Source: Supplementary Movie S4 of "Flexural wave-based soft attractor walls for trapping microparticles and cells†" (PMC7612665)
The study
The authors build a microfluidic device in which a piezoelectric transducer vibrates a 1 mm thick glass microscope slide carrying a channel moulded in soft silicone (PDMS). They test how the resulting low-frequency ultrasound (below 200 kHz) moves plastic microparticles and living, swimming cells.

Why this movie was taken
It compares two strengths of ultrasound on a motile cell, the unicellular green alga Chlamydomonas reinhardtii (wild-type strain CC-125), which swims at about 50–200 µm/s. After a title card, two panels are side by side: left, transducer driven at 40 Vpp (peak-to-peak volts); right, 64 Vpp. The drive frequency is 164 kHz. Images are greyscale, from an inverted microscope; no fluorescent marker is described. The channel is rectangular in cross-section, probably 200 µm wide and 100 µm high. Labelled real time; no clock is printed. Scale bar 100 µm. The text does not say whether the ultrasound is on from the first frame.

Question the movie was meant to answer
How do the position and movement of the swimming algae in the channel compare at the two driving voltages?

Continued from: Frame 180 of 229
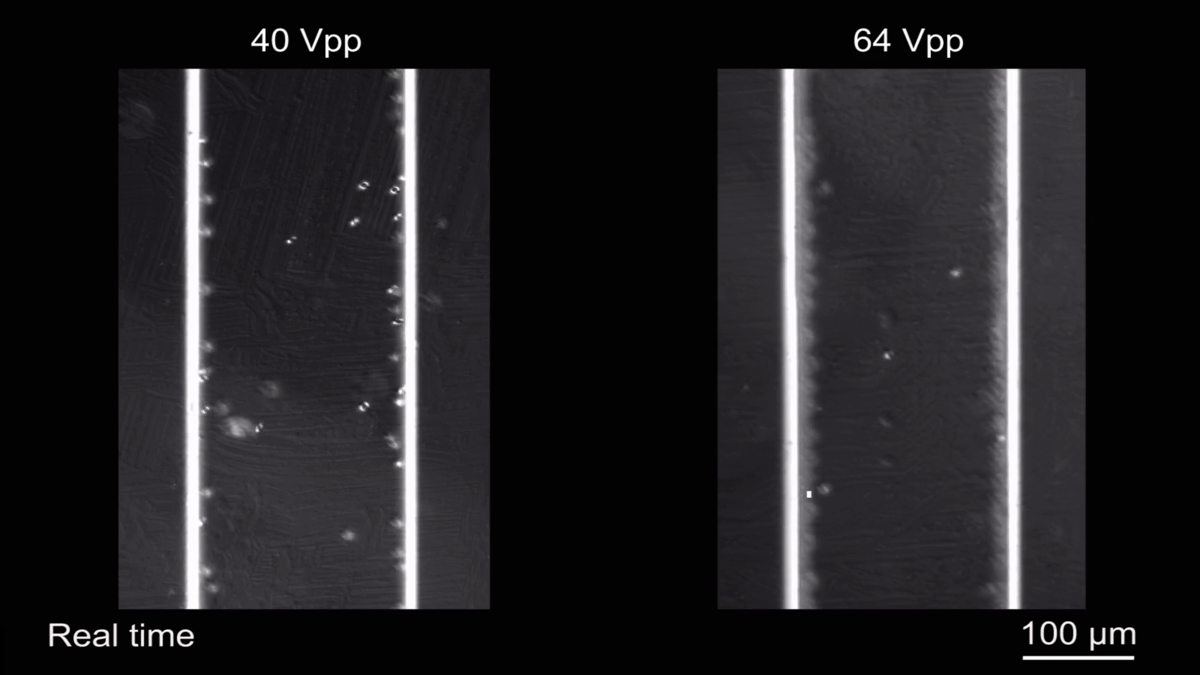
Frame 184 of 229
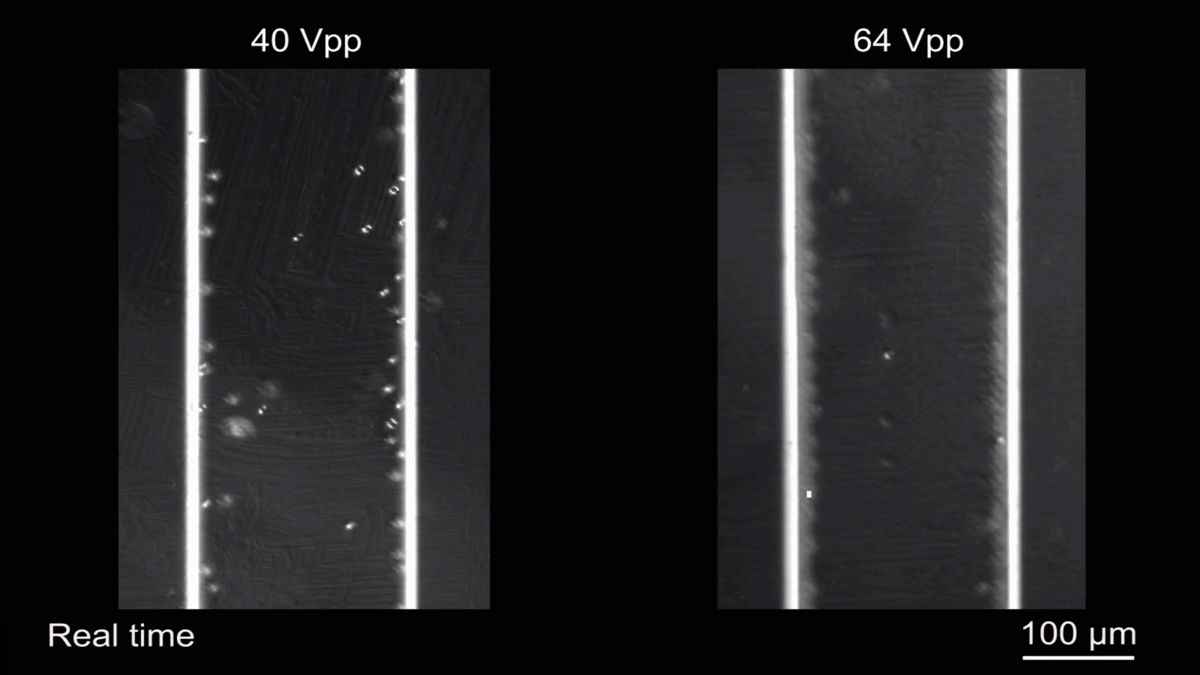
A different alga from the hoverer is captured at 64 Vpp: the one that had drifted obliquely as a blur, some 50 µm off its wall, and then sharpened. It swims straight outward from about 45 to 12 µm in steps of roughly 8, 12 and 13 µm per frame, then disappears into the layer it had left earlier, so even a long excursion ends in recapture. Near the opposite wall the hoverer itself returns more gently, from about 24 to 10 µm, suggesting that its pause was a temporary near-balance between thrust and acoustic pull. From that same layer another escapes to about 40 µm, its steps growing from about 3 to 5 µm. That speeding-up is what a pull fading with distance should produce, though turning inward could also do it.

At 40 Vpp a cell covers a similar stretch, about 36 to 12 µm, at a steadier 6–7 µm per frame, reaching 9 µm only at the end, so its flagella probably supply most of that motion. A neighbour accelerates at 35–45 µm, beyond the reach I proposed; steering may explain it. Meanwhile one cell edges off that wall and another moves about 17 µm off the opposite one.

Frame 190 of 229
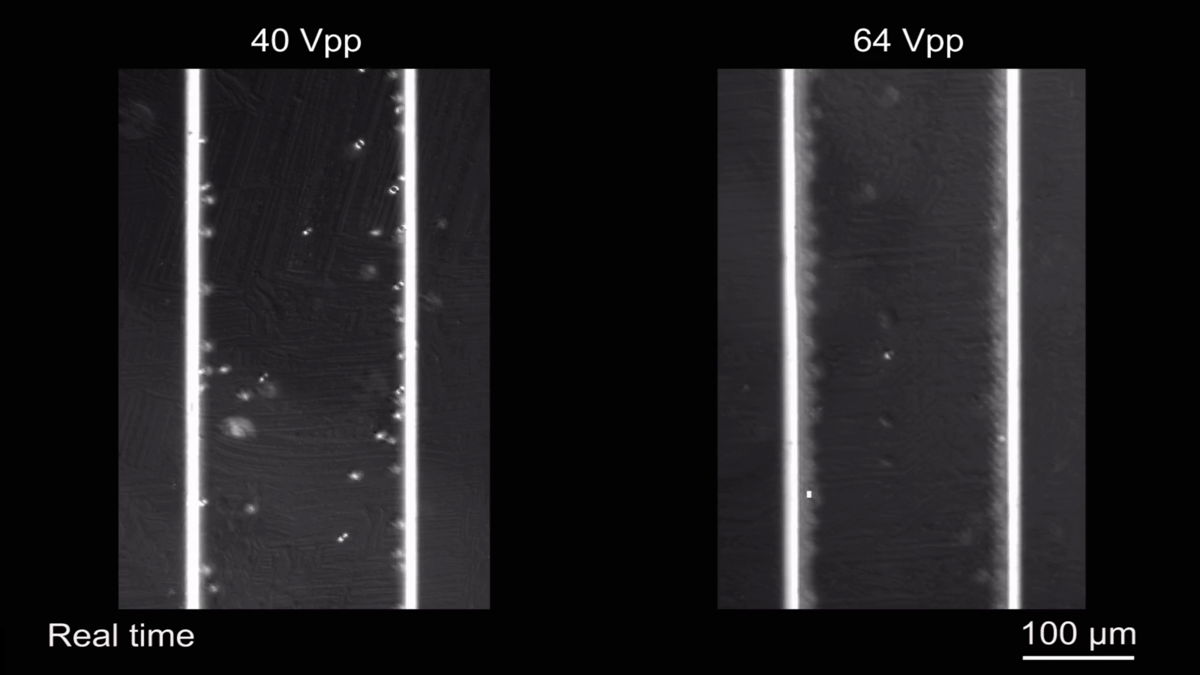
Flagellar thrust wins more of the contests at 40 Vpp in this interval, though the pull still reclaims some cells. One alga swims off a sidewall from about 7 to 43 µm in steady steps of 5–7 µm per frame, without the slow start a strong near-wall pull should impose. It sharpens as it leaves, so my link between escape and blur is not a rule. Two blurred cells also head inward, one from each side, and another leaves by about 20 µm. One escape fails: a cell edges out to about 16 µm, then returns to within 5 µm. An incoming cell meets an outgoing one near the wall, but I cannot tell which is which.

At 64 Vpp the earlier escaper continues from about 38 to 62 µm at roughly 4 µm per frame. It no longer speeds up, so pull is probably weak along its path. Captured cells raced outward over similar distances, so depth or heading probably matters too. A faint cell emerges opposite; both layers persist.

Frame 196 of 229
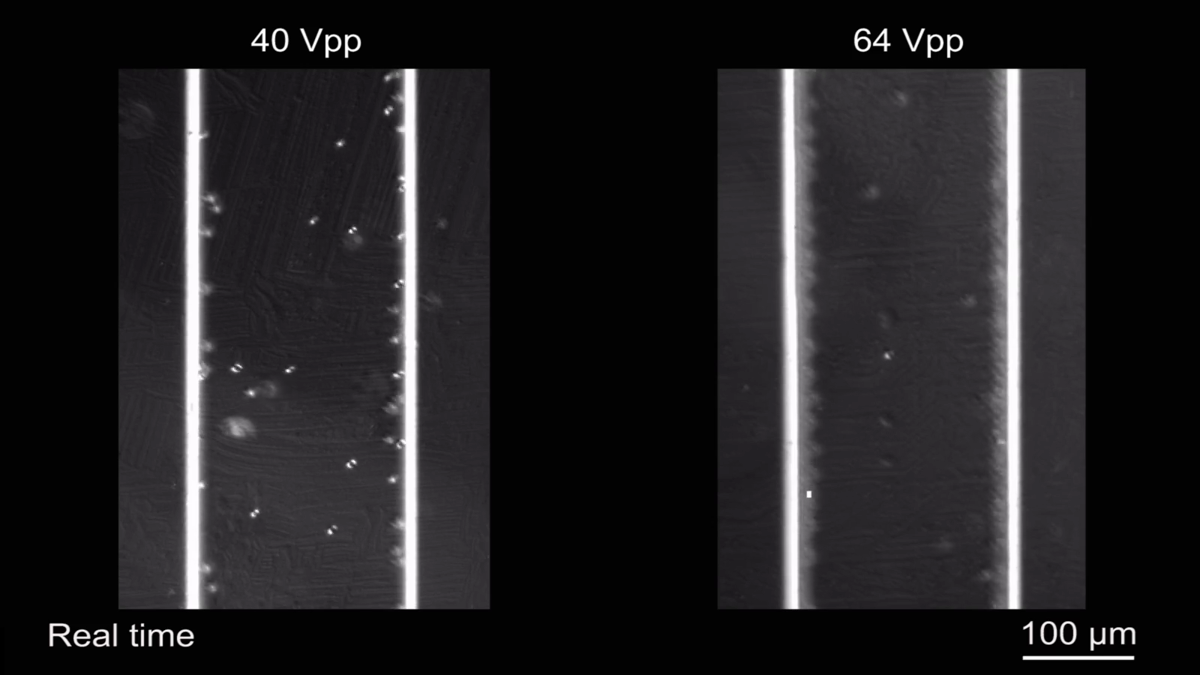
At 40 Vpp, capture and escape run side by side on the same wall, so each cell's heading probably decides whether the acoustic pull wins. One alga moves obliquely from about 38 to 12 µm off the wall, its wallward steps growing from 3 to 6 µm per frame. A neighbour lingers near 18 µm, then joins the wall in steps of about 4–8 µm, again fitting a pull that steepens close in.

Two cells swim inward to roughly 45–50 µm from that wall, stall, then start back. A short-range pull should be weakening there, so flagellar turning explains the reversals better. Another cell appears as a blur about 50 µm out and sharpens with little sideways movement, so it probably swam vertically; some apparent slowing could therefore be motion in depth.

At 64 Vpp the long-range escaper slows to a stop about 70 µm from its wall and begins to edge back, so leaving the layer did not free it to cross the channel. On the opposite side a blurred cell moves from about 35 to 53 µm off its layer at about 3 µm per frame, and another appears about 30 µm out. No capture occurs, and both layers stay intact.

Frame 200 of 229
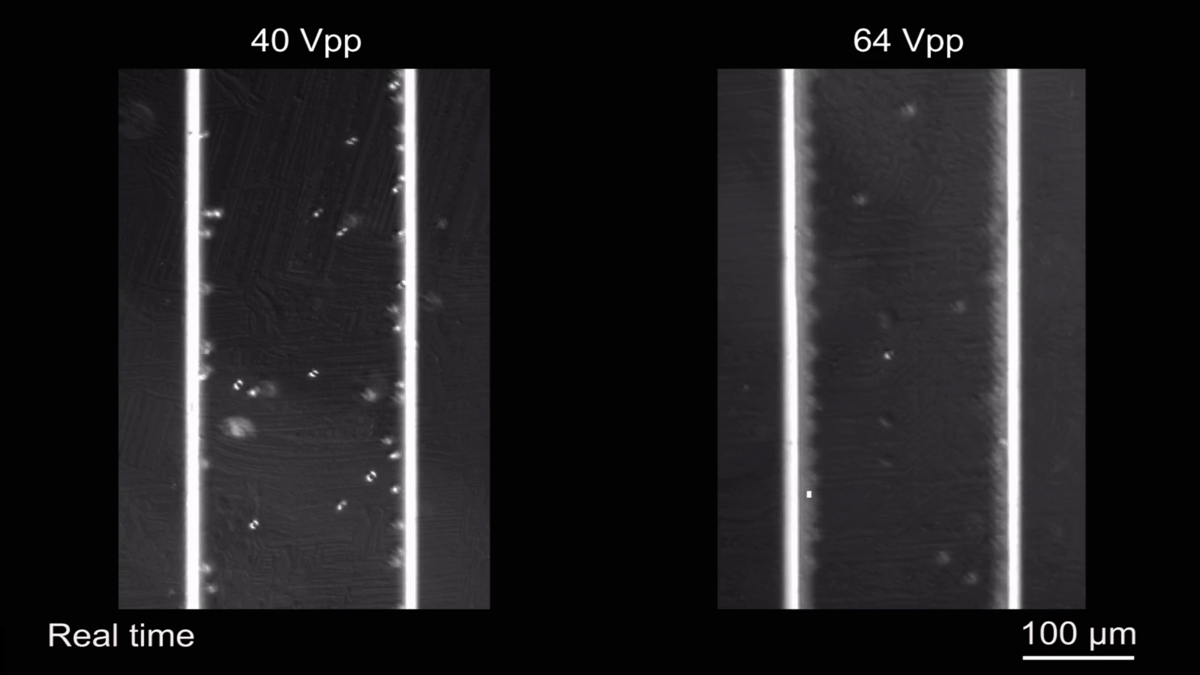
Algae held against the walls at 40 Vpp still have working flagella. One slides about 19 µm along its wall, and two opposite shift about 10 µm lengthwise. A force directed into the wall would oppose leaving far more than moving along it, so trapping probably confines the cells in one direction without stopping them. Local flow is a less likely cause, since the two cells on the opposite wall move in opposite directions.

On that opposite wall, one free cell swims outward from about 47 to 28 µm in steps of 4–7 µm that do not lengthen, while a blurred neighbour leaves, from about 10 to 29 µm out, at 4–6 µm per frame. Such matched speeds suggest thrust dominates both paths, although depth may weaken the pull on the escaper.

At 64 Vpp one cell emerges to about 32 µm and another withdraws from 34 to 43 µm. The long-range escaper that had stalled is now heading back, from about 68 to 57 µm at only 2–4 µm per frame, sharpening as it comes; the blurred cell opposite stops near 57 µm and sharpens too. Nothing is captured, yet both layers persist, so departures remain few relative to the cells held.

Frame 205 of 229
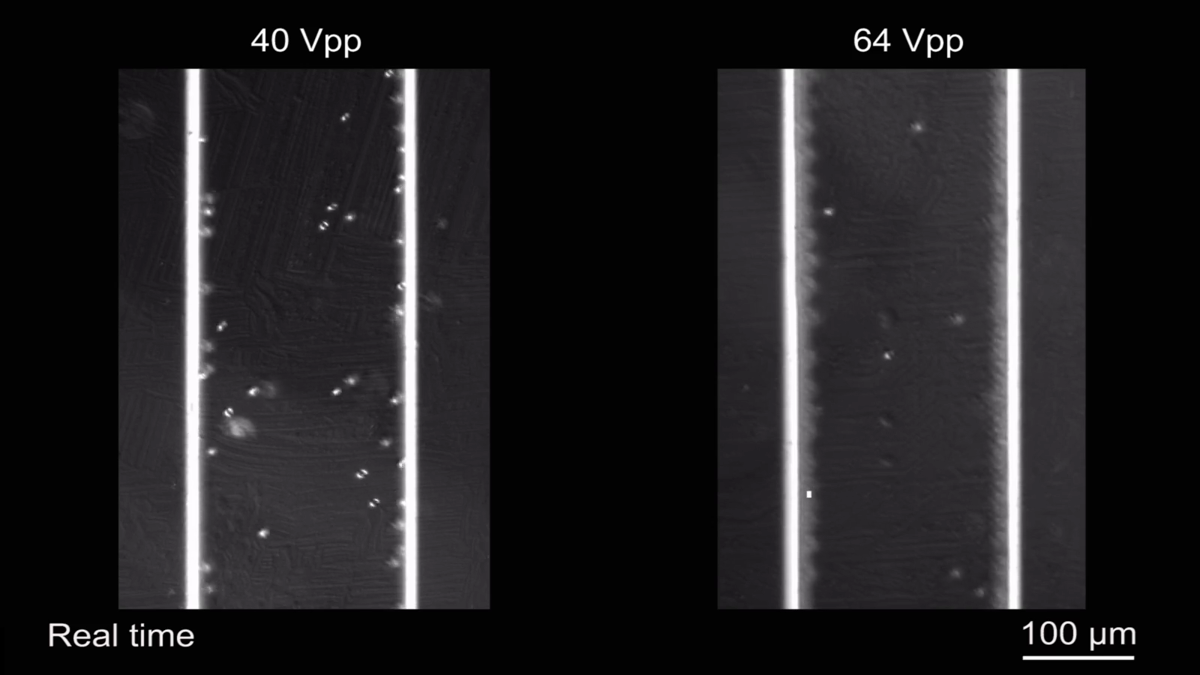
Net wallward pull shows clearly at 64 Vpp in the long-range escaper, now returning to the layer it left over 25 frames ago. Inside about 55 µm, it covers the stretch to 26 µm in steps lengthening from roughly 3 to 10 µm per frame, reaching the edge of the wall layer. It swam out as a blur at no more than about 5 µm per frame, so acoustic pull probably adds to thrust on the way in; its sharpening suggests it also changes depth. Opposite, the escaper that had stalled near 57 µm starts the same return, reaching about 46 µm as it sharpens, while another holds near 43 µm and moves along the channel.

At 40 Vpp, the cell that had swum out to 28 µm is not captured: it turns and moves 9 µm inward. A neighbour passes it wallward, from 55 to 26 µm, its steps growing from 3–4 to 7–8 µm. Both are sharp, so depth hardly separates them, and steering probably decides at this range. The earlier escaper reaches about 47 µm before turning along the channel. Opposite, one cell leaves and another settles back.

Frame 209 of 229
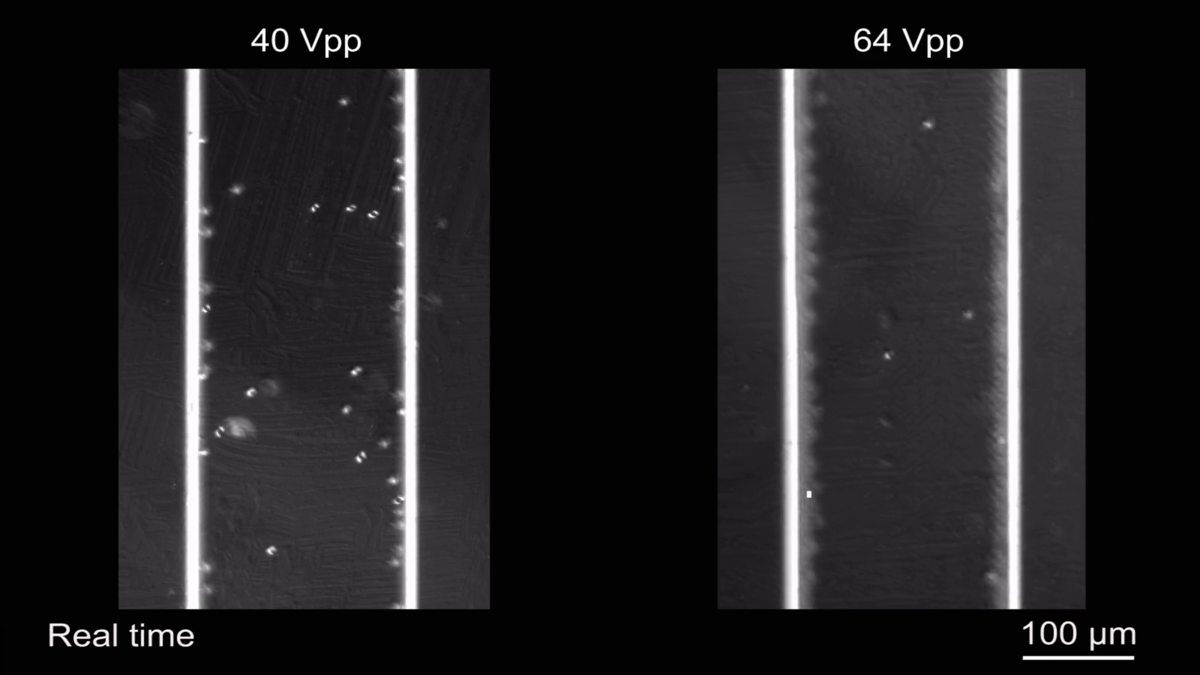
Net wallward pull at 64 Vpp completes one capture and draws in a second alga. The cell that was accelerating earlier takes a step of about 15 µm and vanishes into its layer. On the opposite side another swims almost straight outward from about 46 to 14 µm, its steps lengthening from roughly 3 to 12 µm per frame, while a neighbour that hovered near 43 µm also starts to speed up. That neighbour sharpens as it goes, so a change of depth or heading may have ended its near-balance.

At 40 Vpp the cell last seen at 26 µm is captured but slows as it arrives, its fastest steps being about 8 µm. On the opposite side one cell joins the wall as a blurred cell leaves, from about 7 to 34 µm at a steady 6–7 µm per frame, so escape there shows no sign of drag-back. Among three interior neighbours, two head outward, the leader accelerating from about 1 to 8 µm per frame, and one moves inward. Such divergence again favours flagellar steering over flow.

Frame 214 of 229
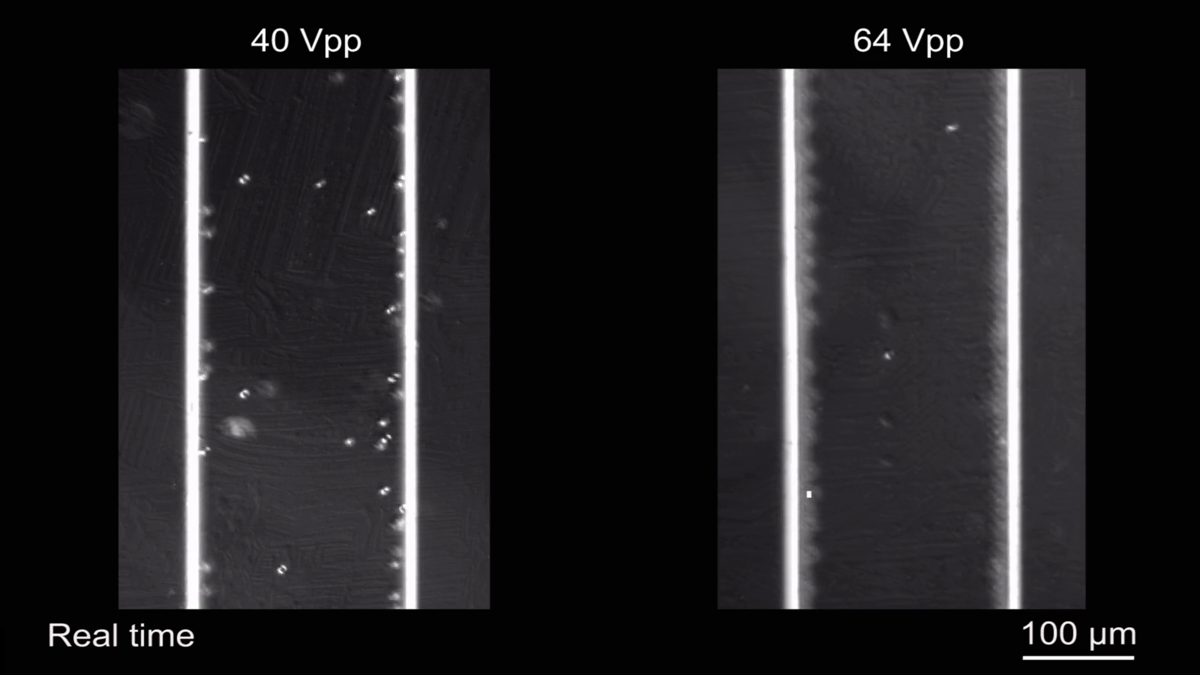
The stronger field has now almost emptied its imaged interior of free swimmers. At 64 Vpp the alga that ended its hover accelerates from about 35 µm out, in steps of roughly 7, 9 and 11 µm per frame, into the layer; its neighbour also merges with it. The one clearly moving cell left heads for the same wall from about 72 to 50 µm, at 3–5 µm per frame.

At 40 Vpp capture outpaces escape. One cell goes from about 42 to 10 µm, its steps lengthening from 4 to 9 µm, so the weaker pull may sometimes reach past 30 µm. Yet the leader of the three interior neighbours slows from 9 to 4 µm as it reaches the wall, and a cell opposite also slows. Extra viscous drag beside a wall, crowding or turning could oppose the pull there.

Flagellar steering persists: one cell swims about 30 µm along the channel while staying some 48 µm out, and the earlier blurred escaper stalls near 40 µm as it sharpens. Another edges 10 µm inward, then turns back.

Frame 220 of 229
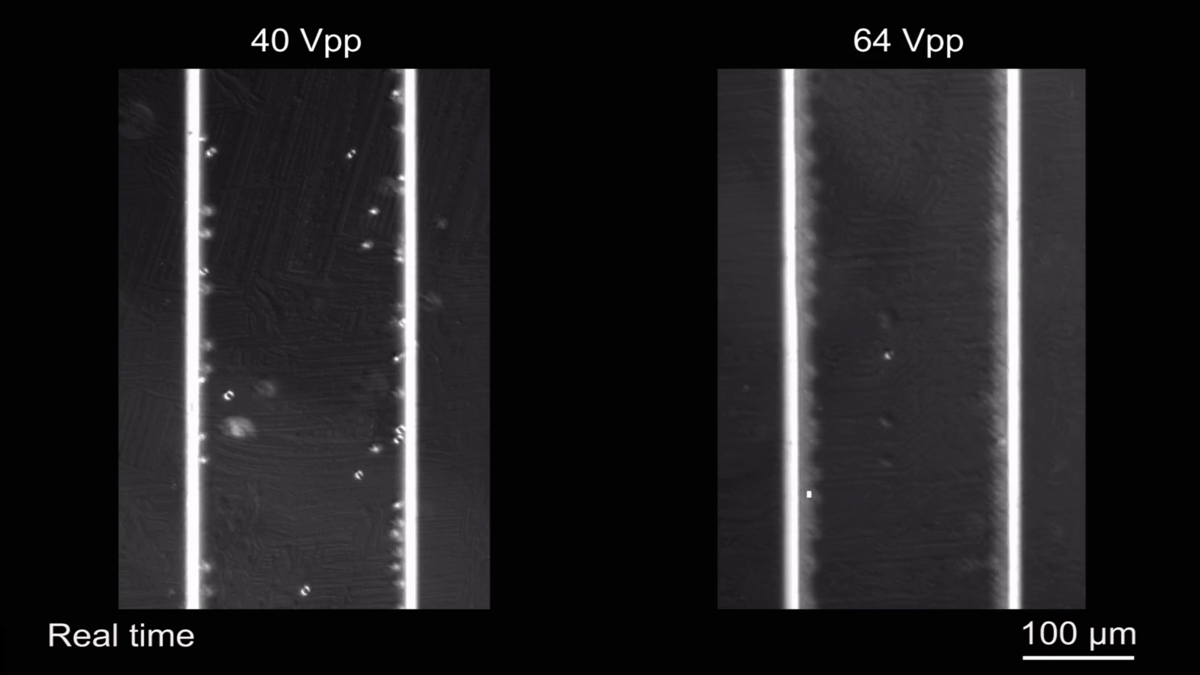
At 64 Vpp the last clearly moving interior alga is captured, leaving the imaged middle with only objects that do not move. It heads outward from about 50 to 16 µm off the wall in steps of roughly 8, 10 and 16 µm per frame, then merges with the layer. Earlier, farther out, it made 3–5 µm steps, so it repeats the steepening pull within one track. A faint blur beside that layer is probably another cell emerging.

At 40 Vpp the algae still divide between capture and escape. The escaper that had stalled and sharpened near 40 µm is now drawn back to the wall it left: its wallward steps grow from about 3 to 8 µm before shortening near the wall, so out-and-back excursions occur in the weaker field too. A longer-lived escaper on that side drifts back from about 39 to 26 µm at only 2–3 µm per frame, perhaps with thrust partly opposing the pull. Opposite, two neighbours linger within 20 µm, then join the wall, while the third creeps inward. Another leaves to about 32 µm at 5–8 µm per frame, while one close by hovers near 27 µm, either balanced or stuck. Heading therefore probably still decides outcomes at 40 Vpp.

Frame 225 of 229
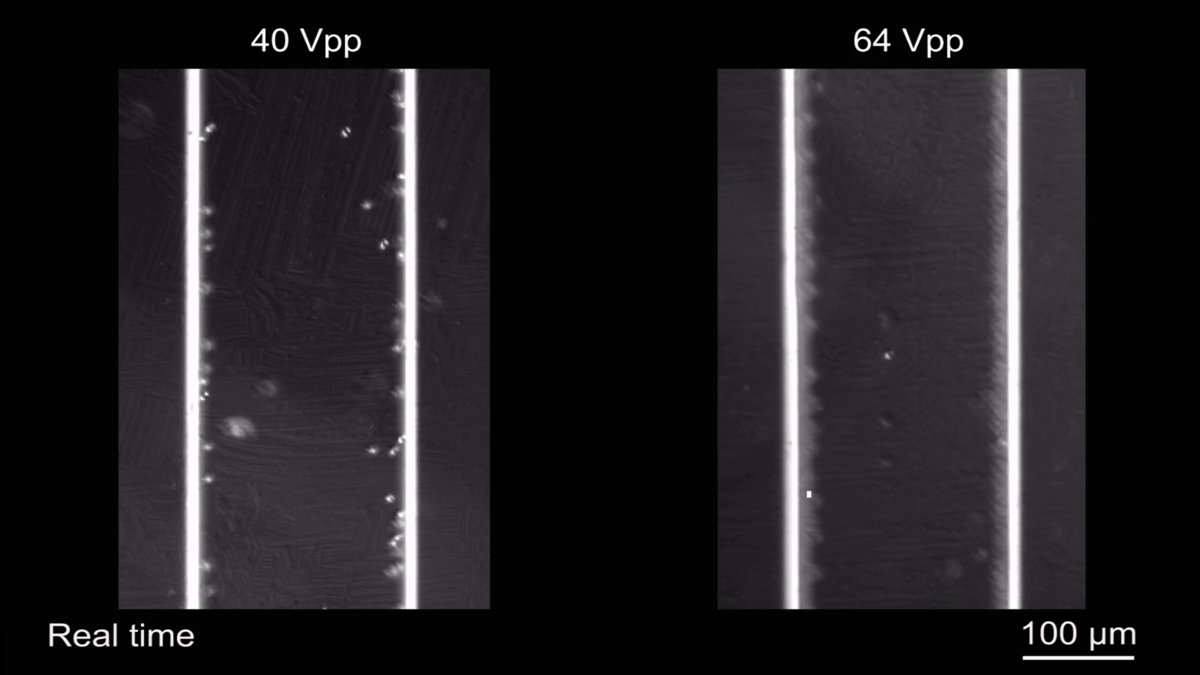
Sound at 64 Vpp still does not seal the walls, so the emptied middle I described was temporary. After the last sharp swimmer was captured, two blurred algae appear off one layer, roughly 20 and 45 µm out, and another shows beside the opposite layer. They probably swam out at a depth where pull is weaker, though arrival from above or below is possible. Both layers otherwise persist.

At 40 Vpp trapped cells keep swimming: on one wall, two slide about 20 µm one way while another moves about 15 µm the other way, ruling against a common flow. Two free cells approach opposite walls, from about 25 to 5 µm at 4 µm per frame and from about 40 to 13 µm at 5–7 µm, without clear acceleration, so thrust probably supplies most of that motion. The earlier escaper pauses near 33 µm, then returns to 18 µm, while its hovering neighbour creeps inward and so is not stuck. Their divergence again points to heading.

